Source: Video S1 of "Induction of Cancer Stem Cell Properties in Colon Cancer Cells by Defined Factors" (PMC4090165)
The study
The authors use retroviruses to introduce OCT3/4, SOX2 and KLF4, or an empty vector (Mock), into the human colon cancer line SW480, sort cells by how strongly they pump out the dye Hoechst33342, and test them for properties of cancer stem cells.

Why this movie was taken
It shows the control, M-V0 cells: SW480 cells given only the empty vector and sorted because they stayed unlabelled by Hoechst33342 without the transporter inhibitor verapamil. A companion movie shows sorted cells from the three-factor culture. According to the paper, sorted cells were cultured for five days, in DMEM with 10% serum, and then followed by time-lapse for 42 hr (original magnification ×20; the figure shows stills every six hours). The file has 33 frames in a single greyscale panel that looks like phase contrast, with no fluorescent marker. The interval between movie frames and the exact span of the file are not stated, and no clock or scale bar is visible.

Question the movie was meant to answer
What shapes, groupings and movements do these control cells show over time, for comparison with the three-factor cells?

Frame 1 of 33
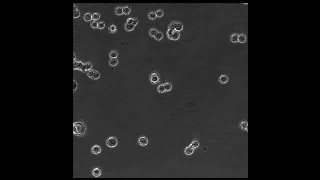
These are SW480 cells, a human colon adenocarcinoma line known from other work to have lost APC function and to carry mutant KRAS and TP53, so Wnt and growth signalling stay high without normal crypt control (PMC11379671, PMC8230477). Parental SW480 cultures already mix cobblestone-like colonies, spindle-like cells and poorly attached, compact spheres (PMC11379671). Spreading requires integrins to grip the substrate and actin to push out lamellipodia, while cadherins hold neighbours together. These control cells carry only empty vector and were sorted for staying free of Hoechst, presumably because verapamil-sensitive ABC transporters export the dye. The movie asks how they spread, group, move and divide without added OCT3/4, SOX2 and KLF4.

At the start the population is sparse and barely spread: nearly every cell is a compact sphere with a bright phase halo and no visible lamellipodium, so adhesion to the dish is probably weak. Many cells sit in pairs with a narrow shared contact, probably sisters from recent divisions, although chance adhesion could also pair them. A few form short chains or clumps of three or more, showing that they can hold together without forming a flat sheet. Roundness alone does not mean mitosis here, since almost all cells share it. One frame cannot reveal motility or division rate.

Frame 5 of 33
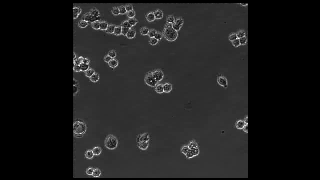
These control cells are dividing, and the daughters stay together, so clusters grow mainly from within. Both lone cells near the lower-left corner become pairs by frame 2, and the lower-right pair becomes about four cells by frame 3. The isolated pair at the far right becomes a tight foursome between frames 3 and 4: its two cells divide almost together, supporting the earlier guess that such pairs are sisters. The daughters are smaller than their parents, as expected when one cell's volume is split. Retained cell-cell adhesion, perhaps through cadherins, probably keeps them touching. In the upper left, new daughters and small shifts close the gaps between neighbouring groups, linking them into a chain.

Some cells also spread. The central compact cell flattens into a broad, granular body by frame 3, and by frame 4 this body has a waist and two dark lobes, so it has probably become two flattened daughters. Upper-left neighbours likewise flatten into a granular patch by frame 5, and a far-right single cell tapers at one end, probably through new integrin grip and actin remodelling. Most groups barely travel, so the earlier inference of weak adhesion needs tempering: these cells can stay anchored while round.

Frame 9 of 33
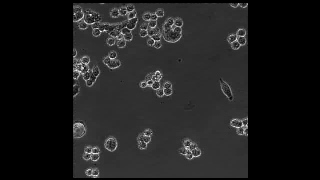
The clusters keep growing by division, and some cells switch between flattened and rounded states. The two broad central cells retract into bright bodies by frame 6, and by frame 7 each is two-lobed, which fits mitotic rounding and division at nearly the same time. Flattening was therefore reversible. The left body yields two small touching cells by frame 8; the right one keeps a bubbling surface, so blebbing, abnormal division or death is not excluded there. The pair beside them also divides, its left cell by frame 7 and its right cell by frame 8, and one daughter appears to move against the central bodies, so this cluster probably joins two families. The upper pair near the lower-left corner is four cells by frame 7 and squares up by frame 8, while the far-right foursome stays at four, so cycling is not synchronous across the population.

Adhesion is also reshaping groups. In the upper-left chain, neighbours merge into a band with a smooth, concave edge and indistinct borders, and the large upper-centre body and its neighbours come under one smooth outline by frame 8, probably as cadherin contacts and actomyosin tension pull cells together. The lone far-right cell stretches into a two-ended spindle with little net travel, so even without the three factors a control cell can adopt an elongated shape.

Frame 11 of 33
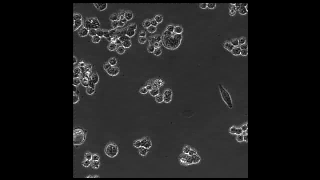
Division continues without breaking up the groups. The far-right foursome, quiet through frame 9, starts another round: one upper cell looks elongated or doubled in frame 10, and about seven cells crowd together by frame 11. Near-simultaneous division probably reflects shared ancestry, although cells entering from the field edge could add to the count. If the file spans all 42 hr, two rounds this close together would be unusually fast for a human cell, so I would not infer a cycle time.

Other groups mainly rearrange. The lower-centre cluster changes from a column to a triangle, and the clump to its right compacts, probably as cortical tension and adhesion shift contacts. In the central cluster, the bubbling body loses its bright rim and merges into a broader, thin granular patch by frame 11, which fits respreading on the dish, although death is still possible; its small outer neighbour persists and broadens. The spindle keeps its shape without clear migration; the field-wide downward displacement is stage drift.

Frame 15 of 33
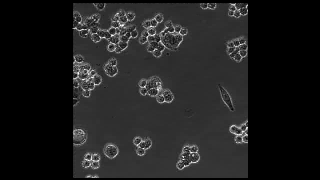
The colonies now grow by two routes: division within a group and joining between groups. The far-right colony, about seven cells earlier, holds roughly nine or ten small cells packed into a rounded patch by frame 15. More small cells line the edge of the very large upper-centre body from frame 13, through division or by rounding free of its shared outline. Beside it, three separate groups bridge into one chain that touches this body, so short-range shifts plus adhesion can unite colonies without long migration.

Contacts remain changeable. The smooth upper-left band resolves into distinct rounded cells while linking to the clump above, so its cells had flattened together rather than fused, probably as cortical tension rose again. In the nearby trio, the lower two cells conversely tighten under one outline. The central granular body persists and rounds into a broad dome, which favours respreading over death.

The foursome and two large solitary cells near the lower-left corner do not divide, and the spindle stays elongated, underlining how unevenly these control cells behave.

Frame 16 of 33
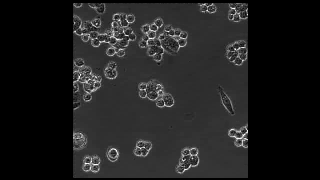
One of the two large, quiet cells near the lower-left corner now changes state: its flat, granular body contracts into a bright, compact sphere inside a faint rim. This is probably mitotic rounding, in which cortical actomyosin stiffens while thin margin stays attached; shrinkage before death is possible, and no daughters are visible yet. At the right edge, below the spindle, two cells still share one capsule-like outline with a waist. Both lobes have been visible since about frame 10, so these are probably sisters from an earlier division held tightly together, not a cell finishing cytokinesis now.

Existing contacts are also being exchanged. The lower-centre foursome closes from a loose triangle into a compact diamond without gaining a cell, probably as adhesion enlarges shared contacts. In the upper-left colony, two cells round out from the lower margin as a neighbour stretches into a flatter, taut-edged shape, so spreading and rounding occur side by side. The spindle and the lower-left foursome barely change.

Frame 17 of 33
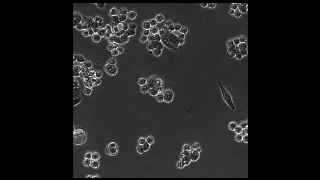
Division is now visible where cells rounded in the previous frame. The two cells that rounded out below the upper-left colony are replaced by a tight group of about four smaller cells. Both probably divided at nearly the same time, making their earlier rounding most likely mitotic, and the daughters stay attached to each other and just under the parent colony.

The large contracted cell near the lower-left corner now contains a small, bright lobe above a larger one, both inside the same faint rim. This fits division within a margin that stayed attached to the dish, which favours mitotic rounding over death. The lobes are unequal, however, so a cell-in-cell arrangement or a large vacuole remains possible.

The lower-centre foursome opens from its compact diamond, with one cell bulging outward, so that tightening was a reversible exchange of contacts. In the trio, the upper cell likewise rounds free of the larger body. The spindle and lower-left foursome are again unchanged.

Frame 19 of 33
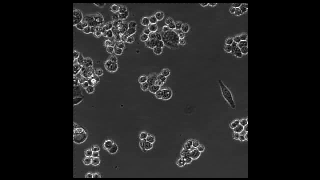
The large cell near the lower-left corner appears to divide: it draws in its faint rim and tightens into one bright body with a dark central bar in frame 18, perhaps a metaphase plate, then shows two similar-sized touching bodies by frame 19, one still bright-rimmed and the other darker. This supports mitotic rounding over death, but two touching lobes do not prove that cytokinesis is complete. The unequal lobes in frame 17 were not yet daughters, so my suggestion of division within the rim was premature.

The neighbouring foursome, long quiet, becomes five as its upper-right cell is replaced by two smaller ones. Even probable sisters can therefore drift out of cell-cycle step.

In the central cluster, the bubbling margin of the granular dome gives way to a short chain of rounded cells projecting outward. Division or cells emerging from beneath the dome could explain this; they remain attached. The new foursome below the upper-left colony now touches its margin, while the trio's upper cell flattens back against its neighbour, showing again that contacts are reversible. The spindle keeps its shape.

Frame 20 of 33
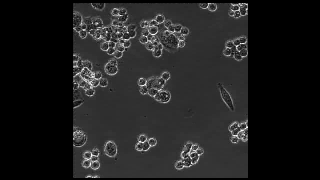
The apparent division near the lower-left corner now looks uncertain: the two touching bodies of frame 19 lie under one smooth, oval outline. Two daughters may have spread tightly against each other, as other neighbours here have done, or incomplete cytokinesis may have let the furrow regress, leaving a binucleate cell. The granular interior shows no clear boundary or countable nuclei.

The lower-centre foursome does the reverse: the cells that shared an outline resolve into separate spheres with no gain in number, probably as cortical tension rises and contacts shrink. In the central cluster, part of the projecting chain sinks back into the broad granular dome, again showing reversible spreading.

The new cells below the upper-left colony now form part of its rounded lower margin. In the left-edge colony, a very bright cell gives way to adjacent round cells, consistent with division, though crowding leaves rearrangement possible. The spindle persists.

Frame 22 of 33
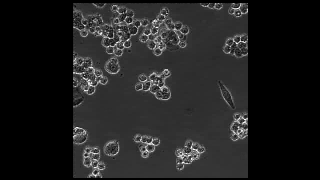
A wave of division now reaches groups that had been quiet. The lower-centre foursome gains a pair of small cells in place of its right-hand cell in frame 21 and holds about seven cells by frame 22, so its members divide close together, as expected of sisters. The lower-left fivesome also gains small cells at its lower and left margins and meets a group at the field's lower edge, where a pair formed by frame 2 had drifted mostly out of view with the stage. The right-edge colony adds small cells on the side facing the spindle. Daughters remain touching in all three.

The two large upper colonies now join: small cells at the edge of the upper-centre colony reach the gap in frame 21 and bridge it by frame 22, probably held by new cadherin contacts. In the central cluster, the granular dome gives way to distinct small cells and the large round body below resolves into about three lobes. That body had drawn together three separate cells visible around frames 8-12, so unpacking explains the lobes better than a new division.

The suspected binucleate cell spreads broader under one outline. With no boundary reappearing, failed cytokinesis becomes more plausible, but nuclei remain uncountable. The spindle persists unchanged.

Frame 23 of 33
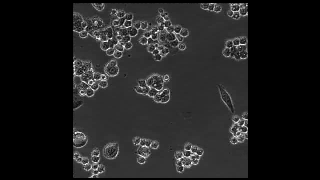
Several groups tighten their contacts without any clear gain in cells. In the central cluster, the distinct small cells of frame 22 draw together into a broad dome under one smooth outline, and in the lower-centre group two neighbours do the same. Rising adhesion relative to cortical tension probably widens their shared contacts, though fusion cannot be excluded. The dome's return shows how readily these cells pack and unpack. It also weakens my case for failed cytokinesis in the suspected binucleate cell, since missing boundaries can hide separate cells.

Spreading and loosening occur nearby: the trio on the dome's left flattens into a tapered margin, while a small cell on its right stands apart as a bright sphere. The lower-left group opens from a compact block into branching chains. In the left-edge colony, a few small, bright cells stand out, possibly mitotic or dying. The spindle persists, and the right-edge colony now lies less than one cell's width from its lower tip without clearly touching it.

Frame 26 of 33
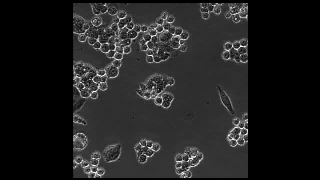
The colonies keep joining by local spreading and division. The trio between the upper-left and left-edge colonies becomes a bridge: its upper cell shifts to the upper colony's margin by frame 25 while its larger body meets the left-edge colony, probably forming cadherin contacts at both ends. Below the left-edge colony, a separate tapered, granular cell reaches into view from the field edge by frame 26, a rare sign of extension or travel.

In the central cluster, the dome loses its smooth rim and flattens into a broad granular patch with ragged, pointed edges, as if integrin grip and actin protrusion now outweigh cortical tension. The bright sphere beside it gives way to a short, two-lobed arm in frame 25 that rejoins the patch, fitting mitosis, though respreading alone is possible. The left-edge colony's bright cells likewise give way to ordinary rounded ones, favouring mitosis over death.

In the lower-centre group, the two cells sharing an outline separate again, so they had not fused. The suspected binucleate cell stretches into a two-pointed lemon, suggesting spreading without visible separation. One ring-like body is now visible inside it, but this could be a nucleus or a vacuole, so its nuclear count remains unresolved. The spindle persists.

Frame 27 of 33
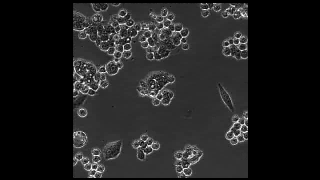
Cells again alternate between spreading and rounding, while division adds to one colony. At the left edge, the tapered, granular cell gives way to a bright, isolated sphere, probably by losing substrate grip and contracting its cortex. Entry into mitosis is possible, but no daughters confirm it. In the far-right colony's upper part, a row of about three cells becomes five or so smaller ones, best explained by division with the daughters kept in contact.

The bridge between the two left colonies holds but is reshaped. Its larger body rounds up, and two small cells now sit where one joined it to the upper colony, through either division or a hidden neighbour slipping into view. In the central cluster, the pointed left margin becomes blunt and lobed and the side facing the lower cells draws into a smooth concave arc, suggesting that cortical tension is regaining ground, so the ragged protrusions were transient. The left-edge colony likewise gains a smoother dome. The spindle persists.

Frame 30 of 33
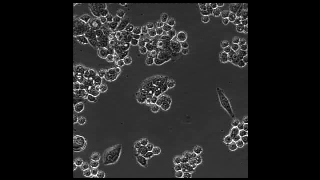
Spreading and rounding continue side by side, with one more probable division. The isolated left-edge sphere becomes two smaller touching cells by frame 28, consistent with mitosis, so the contraction from a tapered to a spherical shape before it was probably mitotic rounding, though a neighbour entering from the edge is possible. A second tapered cell, dark and flat just beneath the left-edge colony, keeps its shape through frame 29 and rounds up only by frame 30, probably as its grip on the dish weakens. A large, bright sphere at the upper-centre colony's outer margin may also be entering mitosis.

The left-edge dome resolves into separate rounded cells, again favouring close packing over fusion, and the clump right of the lower-centre group unpacks similarly, perhaps with some division. Conversely, upper-left margin cells flatten with taut edges, and one lower-centre cell tapers. The bridge's upper contact opens in frame 28, then its tip returns close to the upper colony, showing how tenuous that link is. The spindle persists.

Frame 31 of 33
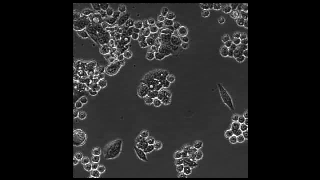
The left-edge cell that rounded up in frame 30 now gives way to two smaller touching cells, so its rounding was most likely mitotic rather than the loss of grip I suggested. A cell can therefore pass from flat and tapered to dividing within a few frames. The large sphere on the upper-centre colony stays single, leaving its possible entry into mitosis unsupported.

Adhesion changes in both directions. The bridge's larger body lengthens toward the upper-left colony and docks broadly on its lower margin while still touching the left-edge colony, probably by enlarging cadherin contacts. At the upper right, a small sphere separates from its colony, a rare sign that cells can come loose.

Spreading also continues: the tapered lower-centre cell narrows into a short spindle, a similar dark, elongated cell appears in the clump to its right, and an upper-left cell flattens behind a straight, taut edge. The original spindle persists.

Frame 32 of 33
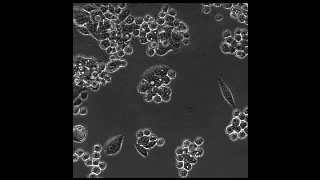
The daughters near the left edge are spreading again soon after their probable division: both lose their bright halos, and the outer one stretches flat beneath the colony, probably as integrin grip and actin protrusion return. The large sphere on the upper-centre colony also flattens into an angular cell without clear daughters, so its rounding, which I had taken as possible entry into mitosis, was probably reversible contraction.

The bridge loosens again. Its larger body swings away from the upper-left colony, leaving at most a small cell in the gap, but keeps its hold on the left-edge colony. The broad docking was therefore transient. In the upper-left colony, a bright boundary now divides a broad flat area, suggesting closely apposed cells.

Two or three small cells replace a larger one at the left-edge colony's outer margin, consistent with division, though hidden neighbours could have emerged. The upper part of the lower-right clump unpacks into distinct cells while its dark cell stays elongated. The spindle and the detached upper-right sphere persist.

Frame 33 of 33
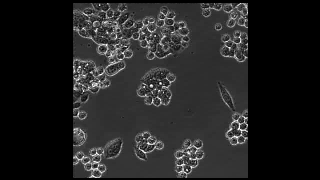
Division and contact rearrangement continue to the last frame. In the lower-left group, two small touching cells replace the uppermost cell, probably its daughters. In the lower-right clump, two adjacent rounded cells take the place of the dark, elongated one, through division or by rounding away from a hidden neighbour. The large cell on the upper-centre colony also appears to give way to two adjacent, unequal cells, so mitosis is again plausible and my conclusion of reversible contraction was premature, although the smaller may be a neighbour.

The bridge's larger body and its small lobe draw under one smooth, capsule-like outline, probably by widening their contact, though fusion cannot be excluded. Small cells still link it to the upper colony. The suspected binucleate cell loses its sharp tip, while its nuclear number stays unresolved, and the tapered lower-centre cell shortens. The detached upper-right sphere shifts toward the far-right colony beyond the stage drift, consistent with weak anchorage.

Overall, these control cells mostly form cohesive colonies that grow by division and local joining, with reversible spreading and little migration. The persistent spindle shows that elongation does not require the three factors.

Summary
These SW480 control cells behave as a loosely epithelial population, in which division adds cells, adhesion keeps daughters together, and shifting cortical tension and substrate grip change their shape. At frame 1 they are mostly round singles, pairs and small clumps covering about a fifth of the field; by frame 33 they cover about half. Cells near the lower-left corner divide by frame 2, and the far-right pair becomes four between frames 3 and 4, then about nine or ten by frame 15. From frame 15, short-range shifts and division also bridge neighbouring groups, and the two large upper colonies join by frame 22. Throughout, cells flatten, round up and respread. Some rounding precedes probable division (frames 6-8, 16-17, 27-28 and 30-31), while other episodes simply reverse. The central group compacts into a dome by frame 23, flattens by frame 26 and remains cohesive at frame 33. Cadherins, integrins and actomyosin probably drive these changes, but none was labelled. If the file spans all 42 hr, frames are about 1.3 hr apart; this is unconfirmed, so I give no cycle times.

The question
The movie answers partly. Control cells are mainly round, growing from pairs and small clumps (frame 1) into cohesive, irregular colonies (frames 15-33). A minority are broad and granular, tapered, or spindle-shaped; one spindle forms in frames 5-8 and persists to frame 33. Most movement is local rearrangement: neighbours tighten, loosen and bridge gaps, with little net travel. A tapered cell that enters at the left edge in frame 26 and a small sphere that separates at frame 31 are rare exceptions. Speeds stay unknown, because timing and scale are missing and the stage drifts. The companion three-factor movie looks different: compact, smooth-edged masses with hidden cell borders sit among many scattered flat, spindle- or star-shaped cells with long processes. With one field each, this contrast is suggestive and cannot by itself be assigned to the factors.

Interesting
1. The spindle never divides while nearby colonies expand, and the large cell at the lower-left edge also stays single, as far as it is visible, from frame 1 to frame 33. They may be arrested, senescent or differentiated. The spindle could also belong to the EpCAM-low, spindle-like subset of parental SW480 cultures (PMC11379671). I am confident of the lack of visible division, not its cause. A FUCCI cell-cycle reporter, followed by EpCAM, senescence and differentiation staining, would test this.

2. The large cell near the lower-left corner rounds, shows two touching bodies at frame 19, then regains one outline at frame 20 and spreads. Failed cytokinesis could make a binucleate, tetraploid cell; confidence is low, since tight apposition can hide borders, and only one ring-like body, a nucleus or a vacuole, is clear inside it from frame 24. Histone and membrane reporters would decide.

3. Clusters repeatedly lose and regain visible cell borders. Three central cells seen around frames 8-12 draw into one round body and reappear as three lobes at frame 22; a lower-centre pair merges its outline at frame 23 and separates at frame 24. Reversible compaction could reflect a changing balance of adhesion and contractility. The shape change is clear, its mechanism a guess. Membrane and E-cadherin imaging, with cadherin-blocking antibody or myosin inhibition, would test it.

